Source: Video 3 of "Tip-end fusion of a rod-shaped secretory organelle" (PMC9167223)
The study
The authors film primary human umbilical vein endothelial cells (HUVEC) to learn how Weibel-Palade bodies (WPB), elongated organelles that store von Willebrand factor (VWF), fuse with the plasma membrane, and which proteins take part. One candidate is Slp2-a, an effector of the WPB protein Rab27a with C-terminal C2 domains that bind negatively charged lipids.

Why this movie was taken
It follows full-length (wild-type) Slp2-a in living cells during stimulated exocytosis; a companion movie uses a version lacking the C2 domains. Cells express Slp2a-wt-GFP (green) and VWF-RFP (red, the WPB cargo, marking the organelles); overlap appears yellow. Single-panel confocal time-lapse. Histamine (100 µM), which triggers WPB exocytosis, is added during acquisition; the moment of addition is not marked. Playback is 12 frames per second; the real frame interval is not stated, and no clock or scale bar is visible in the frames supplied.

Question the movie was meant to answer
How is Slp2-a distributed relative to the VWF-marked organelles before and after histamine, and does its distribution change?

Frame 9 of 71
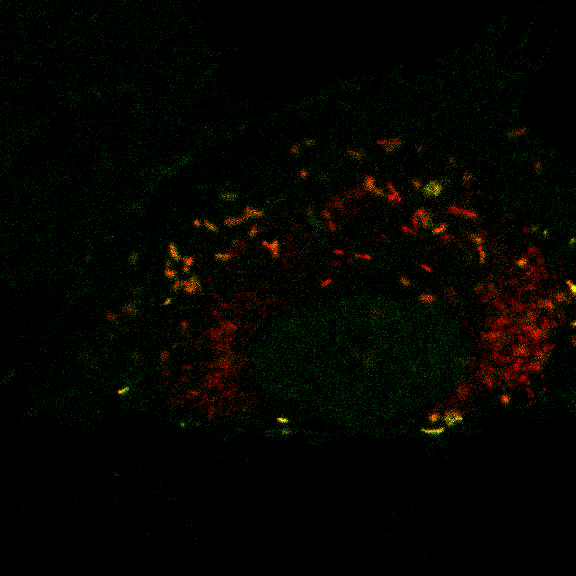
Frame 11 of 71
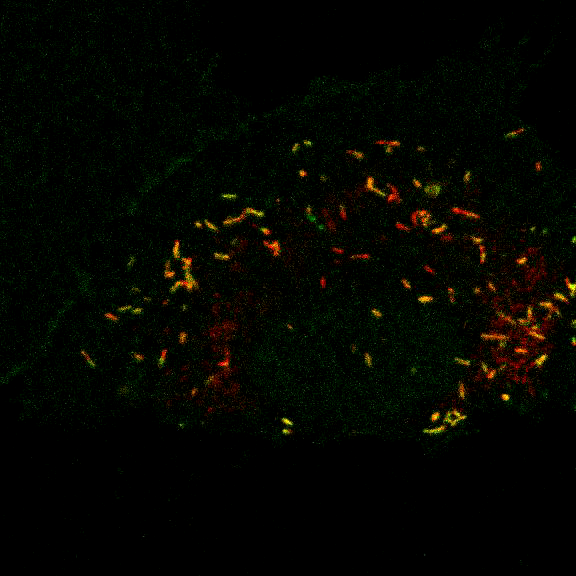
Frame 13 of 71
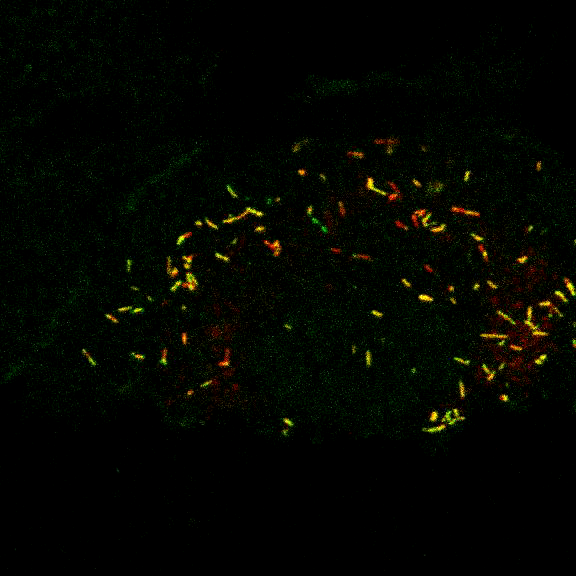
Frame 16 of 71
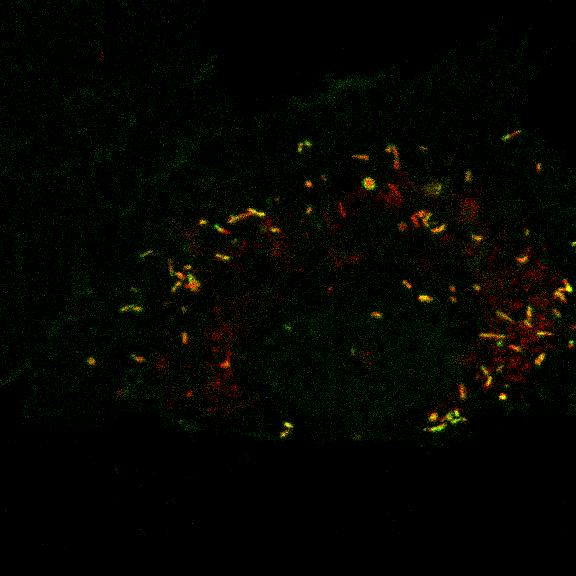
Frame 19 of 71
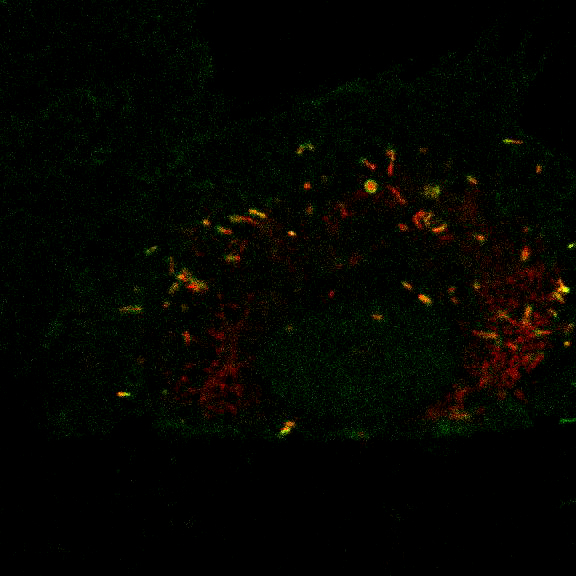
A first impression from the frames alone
Slp2-a-poor organelles appear to fuse too, one step later and straight to a cloud. Seen: in the first step (frames 13 to 14) several sites that round up carry Slp2-a. The long VWF-rich rod beside the upper cluster and a VWF-rich rod above the nucleus, both with little Slp2-a from frame 1, stay rod-shaped at frame 15. By frame 16 diffuse VWF clouds stand in their places, and no Slp2-a rim is seen at any point. Inference: heavy Slp2-a coating may not be needed for fusion. Slp2-a-poor organelles could fuse later, or collapse without a lasting rounded stage. That would suggest Slp2-a affects priming or stability of the fused shape rather than permission to fuse. The number of events is very small, and a VWF-rich site near the left cluster changed in the first step.

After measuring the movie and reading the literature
Slp2-a-poor organelles can fuse; no delay shown
In one cell, a few storage organelles carrying little tagged Slp2-a appear to release their contents after histamine, but they are not all later than Slp2-a-rich ones and do not share a route of their own, and the paper already says Slp2-a is not needed for fusion as such.

The question is whether Weibel-Palade bodies carrying little Slp2-a fuse later, and by a different route, than those carrying much. The decisive tests (z-stack, pore reporter, many wild-type cells, known interval, knockdown imaging) cannot be run on these files, so fusion is inferred from shape and no cause is tested.

Frames 14-15 and 16-17 are duplicates, so there is one change from 13 to 14 and one from 14 to 16, at an unknown interval. The long rod and one rod above the nucleus are intact at 14 and diffuse at 16. For the long rod the peak more than halves while integrated red falls about 11%, and a neighbouring cluster stays sharp, so release is likelier than refocusing. A third rod leaves so little haze that departure is possible.

The contrast built on them does not hold. The long rod has a low mean ratio but a patch of ordinary Slp2-a brightness, and rod B has a green tip from frame 1. The poorest rod turns diffuse in the first step, and another very poor rod becomes round in the first step and persists to frame 23. A Slp2-a-bearing rod goes in the second step, and two richer rods go to haze with no round stage caught. Hand calls give no significant timing difference (11 versus 4 events, p=0.23), nor do automated losses (p=0.79, 0.12).

Some measurements lean the other way. Three of four second-step events are low-ratio. In the C2-deleted movie lost objects had higher ratios than kept ones in 8 of 9 intervals; persistent red round bodies probably explain this, but I did not retest without them. My hand calls also suggested that poor organelles fuse more often (p=0.003), which the automated measure did not repeat.

In the C2-deleted movie some rods become lasting compact red spots with little green, and in the KQ movie rods become red spots or haze. I did not count these events. Published work shows collapse to spheres within 30-200 ms, so sparse sampling could by itself give balls at some sites and clouds at others; that is inference.

What survives: in one cell, 3 of 6 rods low in both ratio and peak green appear to fuse, one is uncertain and two survive. Untagged Slp2-a is also present, so this is not Slp2-a-free fusion. The source paper already says Slp2-a is not required for fusion per se, though it does not relate amount per organelle to timing in what I read. A weak delay remains possible and untested. Interest is low.

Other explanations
1. Slp2-a amount sets delay (first reader). For: 3/4 second-step events are low-ratio; the C2-deleted loss pattern above. Against: A and E go first, H second, p=0.23. About 10%.

2. Slp2-a stabilises the rounded shape. For: the clearest lasting ball (L) is green-rimmed. Against: E persists with little green, richer J and K go to haze, red balls last in the C2-deleted movie. About 5%.

3. Movement or refocusing. For: (301,171) and (379,141) moved; some edge rods vanish with no cloud. Against, for D and B: a cloud stays in place while neighbours stay sharp. About 5% for D and B, about 35% for C.

4. Low GFP is not low Slp2-a. HUVEC contain untagged Slp2-a, and the ratio depends on VWF-RFP load. Not excluded; compatible with any of the others.

5. Poor organelles fuse preferentially. Hand calls: fused (n=15) median 0.60, survivors (n=54) 0.87, p=0.003. Automated: p=0.20 (13 to 16) and 0.31 (13 to 18). The hand set was seeded with the rods under test and omits ambiguous green losses, so selection bias is likely; not excluded. About 5%.

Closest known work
Nearest: PMC9167223 (opened, source). Same cells and movie; Slp2-a is not required for fusion per se, from knockdown and mutants. Left over: only that 3 of 6 organelles low in Slp2-a-GFP appear to fuse in one cell, which that statement predicts. No new mechanism is left.

PMC4169479 (opened, passages): WPB fusion turns the rod into a swollen spheroid, after 30-200 ms, sometimes retaining VWF. Same shape change; no Slp2-a in the passages read.

PMC4760305 (opened, passages): over-expressed MyRIP, another Rab27a effector, blocks WPB fusion, and mutants change its delay and extent. Related question; different effector, cell-level kinetics.

PMC5558267, PMC6166140: abstract openings only, not opened. The Slp2-a knockdown paper cited as Francis et al. was not found by my search; known only through the source paper.

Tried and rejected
Delay linked to low Slp2-a: not supported (p=0.23; 0.10 with ambiguous losses; automated 14 to 16 p=0.12).
Direct-to-cloud specific to poor organelles: contradicted by E, J and K.
Preferential fusion of poor organelles: p=0.003 by hand, not by the automated call (p=0.20, 0.31).

Other a check measurements, including adverse ones. Main movie: 4 to 7, 3 lost with higher ratio (1.02 versus 0.79, p=0.042; rho -0.37, p=0.001); 7 to 11, 3 lost with lower ratio (0.31 versus 0.61, p=0.035); 11 to 13, 6 lost with lower ratio (0.11 versus 0.55, p=0.098; rho 0.27, p=0.014); 16 to 18, 2 lost, p=0.20. These precede or follow the steps in question, have few losses and opposite signs, and focus changes there, so the loss measure is partly sensitive to focus and motion. C2-deleted: lost ratios higher in 8 of 9 intervals, p<0.05 in 7. DN 4 to 5: 2 losses, both poor, of 3 poor; its other four steps have 0 poor lost. KQ 1 to 2: 31 of 54 poor objects lost (lost 0.07 versus kept 0.37), but mean red fell from 4.4 to 2.6. None was used as evidence for timing.

